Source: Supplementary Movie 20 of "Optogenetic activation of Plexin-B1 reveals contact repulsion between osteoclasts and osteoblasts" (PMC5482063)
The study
The authors built optoPlexin, a light-controlled version of the guidance receptor Plexin-B1 (its intracellular part fused to the blue-light-sensitive protein Cry2), designed to be drawn to the plasma membrane and clustered by blue light. They use it in cultured mouse osteoblast-like MC3T3-E1 cells to test what Plexin-B1 signalling at a chosen spot does to a cell.

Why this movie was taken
To follow cell adhesions while optoPlexin is activated locally. Both panels show the same cell by TIRF microscopy, which images only the layer next to the coverslip. Left: mVenus-optoPlexin in false colour, scale 1.0 (black/purple) to 8.0 (red). Right: mCherry-Paxillin, an adhesion marker, in inverted grey, so darker means more signal. A small circle in the right panel marks the region of blue-light illumination (440 nm, 5 µm diameter according to the methods). The clock reads min:s and runs from -01:40 to 13:20, about 10 s per frame; negative times are presumably before illumination. Scale bar probably 10 µm, as in the matching figure.

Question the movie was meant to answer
Do paxillin-marked adhesions and cell shape change during local illumination, and if so where and when?

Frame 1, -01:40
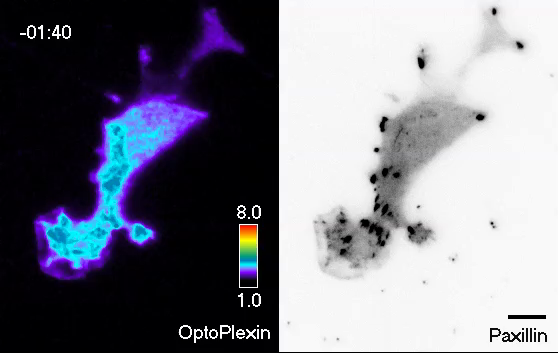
An osteoblast-like cell is holding on to the coverslip before its Plexin-B1 signalling is switched on. Paxillin is a scaffold protein of integrin adhesions, which couple the matrix to contractile actin, so its dense patches mark where the cell grips. They cap the tips of the thin processes and the pointed corner of the body, line one edge, and crowd the narrow neck, the spread lobe beyond it and a small side bud where the two meet. The lobe also has a thin, paxillin-poor rim, probably a lamellipodium, which would make this the protruding end and the thin processes at the opposite end older attachments; one frame cannot confirm that polarity.

In other work, B-family plexins activate RhoA through bound RhoGEFs (PMC4138210), while the plexin GAP domain inactivates Rap, an activator of integrins; whether it also acts directly on R-Ras is disputed (PMC3787391). A local pulse could therefore raise contractility, weaken adhesion or do both, and the experiment asks what the adhesions and cell edge then do.

OptoPlexin is still low on its scale and no illumination circle is shown, consistent with the unstimulated state. Its modestly stronger signal in the neck and lobe may reflect closer membrane contact or more cytoplasm within the TIRF layer, so it need not mean activation.

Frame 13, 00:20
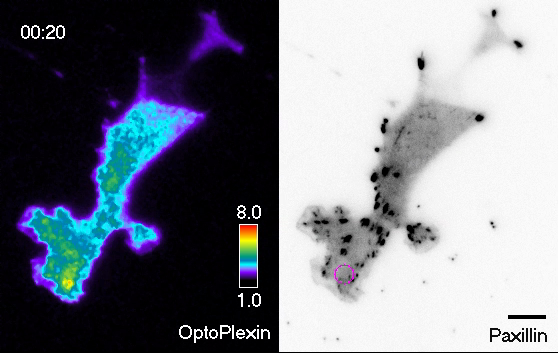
The cell was already remodelling its front before the blue light came on. The lobe pushed out in two directions, its lower tip advancing about 6 µm and the other corner 4–5 µm, while the thin margin between them drew in. Small paxillin patches now sit in the new arms, probably nascent adhesions, while neck and rear attachments largely persist. This supports the earlier guess that the lobe is the protruding end, and means its forked shape cannot be credited to illumination.

The side bud behaves differently. Apart from a thin veil that flickered along its edge, it kept its size, about 65–70 µm², until -00:10, then began a sustained spread around time zero, reaching about 85 µm² now. That coincides with light onset to within a frame, which makes a link possible but is also fast for a signalling response.

OptoPlexin rose by some 15% in the body before time zero while paxillin signal there stayed level, so closer contact with the coverslip is an unlikely cause; imaging light may have weakly activated Cry2. With illumination in the lower lobe, a stronger hotspot has developed at or just beyond the circle, already rising at 00:00, consistent with local recruitment or clustering. The illuminated tip has not retracted and nearby adhesions remain.

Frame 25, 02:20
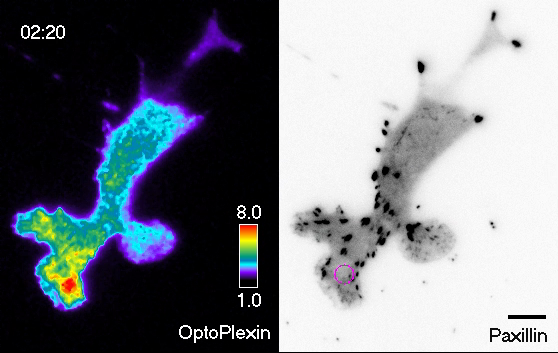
The cell is concentrating optoPlexin in the illuminated arm without yet withdrawing it. The hotspot, centred at the distal part of the circle, has climbed to the top of its scale, and a graded rise extends through the lobe into the other arm, while the body and neck gain much less. Continued Cry2 recruitment and clustering, with activated molecules diffusing through the lobe or stray light reaching it, would probably give this pattern.

The illuminated tip has edged forward by about 2 µm. Its thin margin drew in beside the circle and left a deeper cleft between the arms, but farther out it was lost and regrown, so the arm's distal part still gained area. Paxillin patches beside the circle persist and enlarge, those on the inner flank roughly doubling in area, so local adhesion disassembly is not evident; adhesions there are still assembling.

The clearest response in shape is elsewhere: the side bud, low in optoPlexin, about doubles into a broad, rounded lamella, fastest after about 01:40, with fine, probably nascent, adhesions beyond its older cluster. Plexin signalling may favour protrusion away from itself, or contraction may push cytoplasm there. The spread began with the light, not clearly before it, yet one coincidence of timing cannot show that light caused it.

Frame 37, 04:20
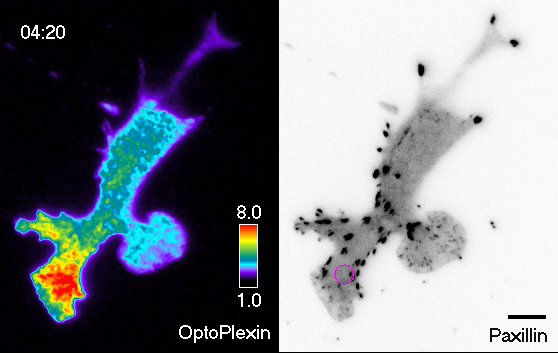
The illuminated arm now carries optoPlexin at the top of its scale across most of its width, yet it is still protruding rather than retracting. Its tip crept about 3 µm farther out, mostly before about 03:40, and the part beyond the circle grew by about half, its outer flank bulging while the inner flank began to pull back to the paxillin patches there. The outline became angular. The other arm, with intermediate optoPlexin, thinned clearly: its edges pulled in between points while its end stayed anchored by paxillin patches and briefly trailed a fine fibre. In that arm, membrane protrusion seems to be failing or tension rising between adhesions that still hold. RhoA-driven contraction could do this, but the movie does not report RhoA or force.

Paxillin patches flanking the circle persist and grow a little more, arguing against rapid, wholesale local disassembly, while the advancing tip has gained few strong ones.

The side bud keeps enlarging steadily, sown with small, probably nascent adhesions. Its optoPlexin rises modestly but stays far below the arm's, so protrusion is increasingly biased toward this low-plexin region; an onset matching the light fits a plexin effect without proving one.

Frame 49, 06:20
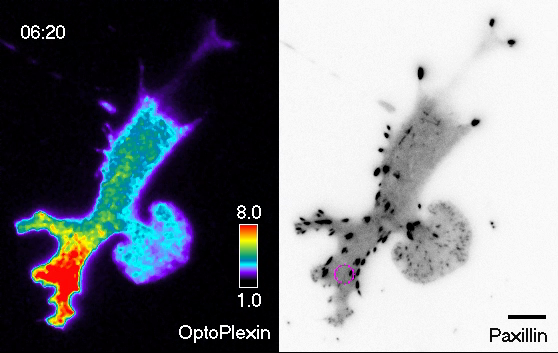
The illuminated arm is now losing its spread membrane while keeping its grip. Its outer flank caved in between 04:20 and 05:00, leaving a spur where paxillin patches hold and a rounded bulb at the end; from about 05:10 the bulb collapsed too, leaving a narrow, ragged stalk by 06:20. The tip still reached 1–2 µm farther out during this time, so this is a lateral collapse rather than withdrawal of the tip. Small new paxillin patches gather in the foot as it shrinks, and those around the circle persist. That fits failed lamellipodial protrusion, raised contraction, or both, acting between fixed anchors. OptoPlexin saturates its scale through most of the arm and spreads toward its base; the other arm also thins.

The side bud, still low in optoPlexin, expands and curls back on both flanks into a fan, with many small, probably nascent, paxillin patches near its margin. It now behaves as the cell's main leading edge.

At the rear, adhesions slid inward by roughly a micrometre and the long process faded, perhaps because tension on the old attachments is rising.

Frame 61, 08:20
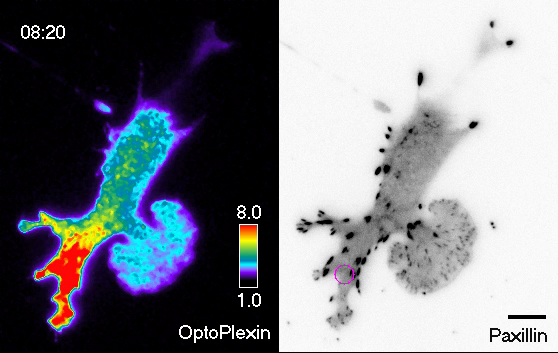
The illuminated arm keeps collapsing sideways onto its adhesions. Its flank spur pinches to a thin neck ending in a small knob, and the stalk tapers above a foot that still holds its ground. The other arm thins the same way, its end shrinking to finger-like points over the paxillin patches. Most patches around the circle stay put, so what is lost is mainly the membrane between the anchors. OptoPlexin's intermediate levels now fill the base of both arms, so the second arm is no longer a clean unstimulated control.

The low-optoPlexin fan advances another 2–3 µm, fairly steadily. Many of its adhesions have lengthened into short streaks pointing outward, as if some nascent contacts are maturing under traction, while the older cluster at its stalk shrinks.

The rear now retreats more clearly: the body's trailing edge, which had held still, draws in by about 2 µm, and the adhesion behind it slides inward about 1.5 µm, faster than before, without releasing. Raised RhoA contractility could pull on it, but so could traction from the growing fan.

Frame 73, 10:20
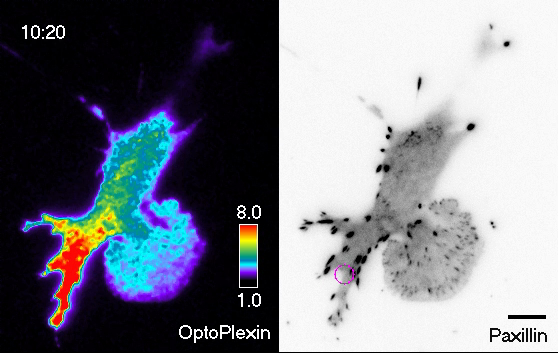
The cell is starting to let go at its rear while both optoPlexin-rich arms keep shrinking onto their anchors. The adhesion behind the body, which had slid inward while still dense, narrows to a thin but distinct streak, losing about half its paxillin after about 09:00, and one of the two patches on the far process nearly disappears. Paxillin is leaving these old attachments, so they are probably disassembling, as the trailing edge draws in by up to 5 µm on one side and becomes slanted. Because they lie far from the circle, a pull transmitted through the cell is likelier than local plexin signalling, though ordinary adhesion turnover is possible.

In the illuminated arm, the flank spur loses its knob and recedes to fine wisps, and the foot narrows and slips back by somewhat under 1 µm, its first hint of withdrawal. Dense patches beside the circle still hold. The other arm's end thins to a finger.

The low-optoPlexin fan advances another 2–4 µm and fills in toward the neck. Its outward-pointing adhesions persist near the margin while the old stalk cluster breaks up, so grip is shifting to the new front.

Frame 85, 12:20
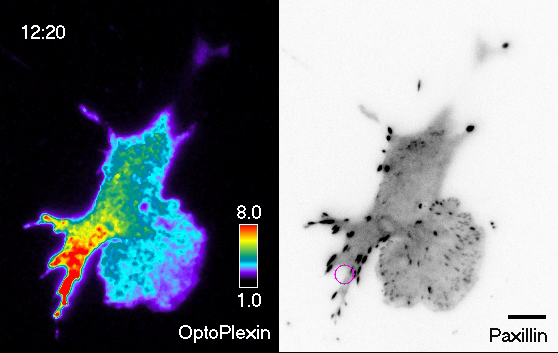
The illuminated arm has begun true withdrawal: its foot slips back 2–3 µm, leaving a wisp of membrane behind, while the paxillin patches at its tip shrink. Dense patches beside the circle still hold, so loss of grip is confined mainly to the tip. Contraction against weak distal contacts could explain this, as could adhesion weakening by plexin itself. The membrane between the flank patches has drawn out of the light spot until about a third of the circle lies over bare coverslip, so less receptor is being illuminated. That may be one reason optoPlexin saturates only half as much of the arm as at 10:20, alongside loss of membrane area and spreading through the cell; its level in the neck holds steady while the fan's base brightens.

The fan still grows, but unevenly. Its outer side stalls while it pushes toward the illuminated arm and away from the neck, and after about 11:20 its smooth rim splits into two lobes. Its upper flank fills in toward the body, reducing the gap to a small hole.

At the rear, the trailing edge caves in another 2–3 µm between its anchored corners. The adhesion behind it keeps dwindling, to about a fifth of the paxillin it held two intervals ago, so this attachment is close to being lost.

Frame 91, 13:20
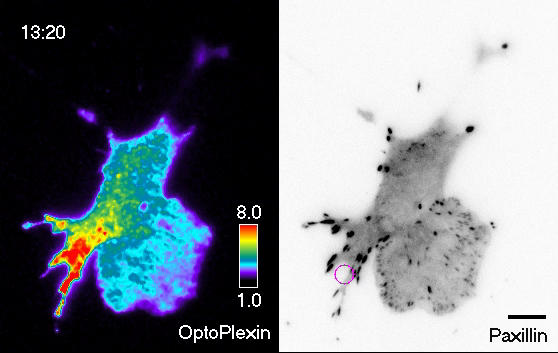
The cell finishes the movie polarised away from the illuminated arm, which is still thinning onto its anchors. Its stalk narrows to a thread and optoPlexin saturates less of it, but the foot now barely slips, so withdrawal has slowed. The dense paxillin patches beside the circle still hold and a few persist at the tip, while one along the stalk fades. About half the light spot now covers bare coverslip, so the arm receives less of the stimulus. The other arm keeps its anchored finger.

The fan's outer side, stalled a minute ago, starts again: from about 12:40 it pushes out 1–2 µm into a blunt corner, while the neighbouring flank barely moves and the lower lobes creep forward. Protrusion is probably now renewed in local bursts. The fan carries more optoPlexin than it did as a bud, though far less than the arm, so its advance does not require complete absence of the receptor.

At the rear, the pointed corner of the body recedes by 1–2 µm as its side anchors hold.

Overall, local plexin activation accompanies membrane collapse between persistent adhesions and growth elsewhere. The bud's growth starting with the light fits a plexin effect, but the weak pre-light rise in optoPlexin, the short baseline and the absence of an unstimulated control leave causality open.

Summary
Paxillin-rich integrin adhesions anchor this cell while actin-driven protrusion and contraction reshape the membrane between them. OptoPlexin is designed to add Plexin-B1 signalling, which in other work activates RhoA (PMC4138210) and inactivates the integrin activator Rap (PMC3787391). Before light, the cell was already remodelling: its front lobe forked, while a small side bud kept its size. The bud began to spread as the light came on. By 02:20 optoPlexin peaked near the illuminated spot and was graded through the lobe. The illuminated arm kept protruding until about 04:20, then its flanks collapsed while its tip still edged outward, leaving a ragged stalk by 06:20. Its tip slipped slightly from about 09:00 and withdrew 2–3 µm between 10:20 and 12:20. The other, less optoPlexin-rich arm also thinned. Meanwhile the low-optoPlexin bud became a fan about 30 µm across, with many small, outward-pointing adhesions, and joined the body's flank. Rear adhesions slid inward and several shrank, as the trailing edge caved in, mostly after 08:20. The cell ended polarised away from the illuminated arm, probably through combined contraction and redirected protrusion.

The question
Yes, adhesions and shape change during illumination, but the movie answers only partly, because cause is not established. In the illuminated arm, shape changes before grip is lost: membrane collapses between adhesions (compare 04:20 and 06:20), and tip patches shrink at about 12:20. Patches flanking the circle do not dissolve; their total area grows two- to threefold between 00:20 and 10:20, while patches nearer the arm's base shrink. Away from the light, the fan gains many small adhesions (02:20 to 08:20) while rear adhesions slide and fade (10:20, 13:20). The bud's growth and faster rear sliding both follow light onset closely, which favours a plexin effect. Pre-light forking, a weak rise in optoPlexin before light, its spread beyond the circle, and the lack of an unilluminated or signalling-dead control limit attribution. The paper's Movies 16 and 19 show other cells also growing a lamella away from the spot, and in Movie 16 myosin light chain gathers near the illuminated side, so contraction there is plausible here.

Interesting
First, adhesions flanking the circle enlarge while the membrane around them withdraws. Local RhoA tension might reinforce them, although adhesion growth can be insensitive to tension in other cells (PMC3726642) and crowding or fusion could contribute. The less activated arm's end adhesions also grew until about 08:20. I am fairly sure of the enlargement, unsure of its cause. Test by tracking patch area and traction force, with a ROCK inhibitor or a RhoGEF-uncoupled optoPlexin.

Second, the adhesion behind the body slid roughly 6 µm toward the cell. It hardly moved before light (about 0.1 µm/min), then slid at about 0.4 µm/min and nearly twice that between 06:20 and 09:20. Other rear adhesions were already creeping inward at about 0.2 µm/min and sped up more gradually. Plexin may thus add to contraction already present; in other cells, a local rise in traction precedes adhesion sliding and disassembly (PMC11217342). I am fairly sure of the speeds, unsure of their dependence on light, because the baseline lasts only 100 s. Test with longer dark baselines and mock illumination.

Third, the fan grew as both arms shrank, suggesting competition for membrane, Rac activity or actin. This is speculative, since the bud's growth began within about 10 s of light, before either arm had collapsed. Test with a Rac biosensor, and by illuminating the bud itself: if plexin steers protrusion, the fan should stall and the arms recover.

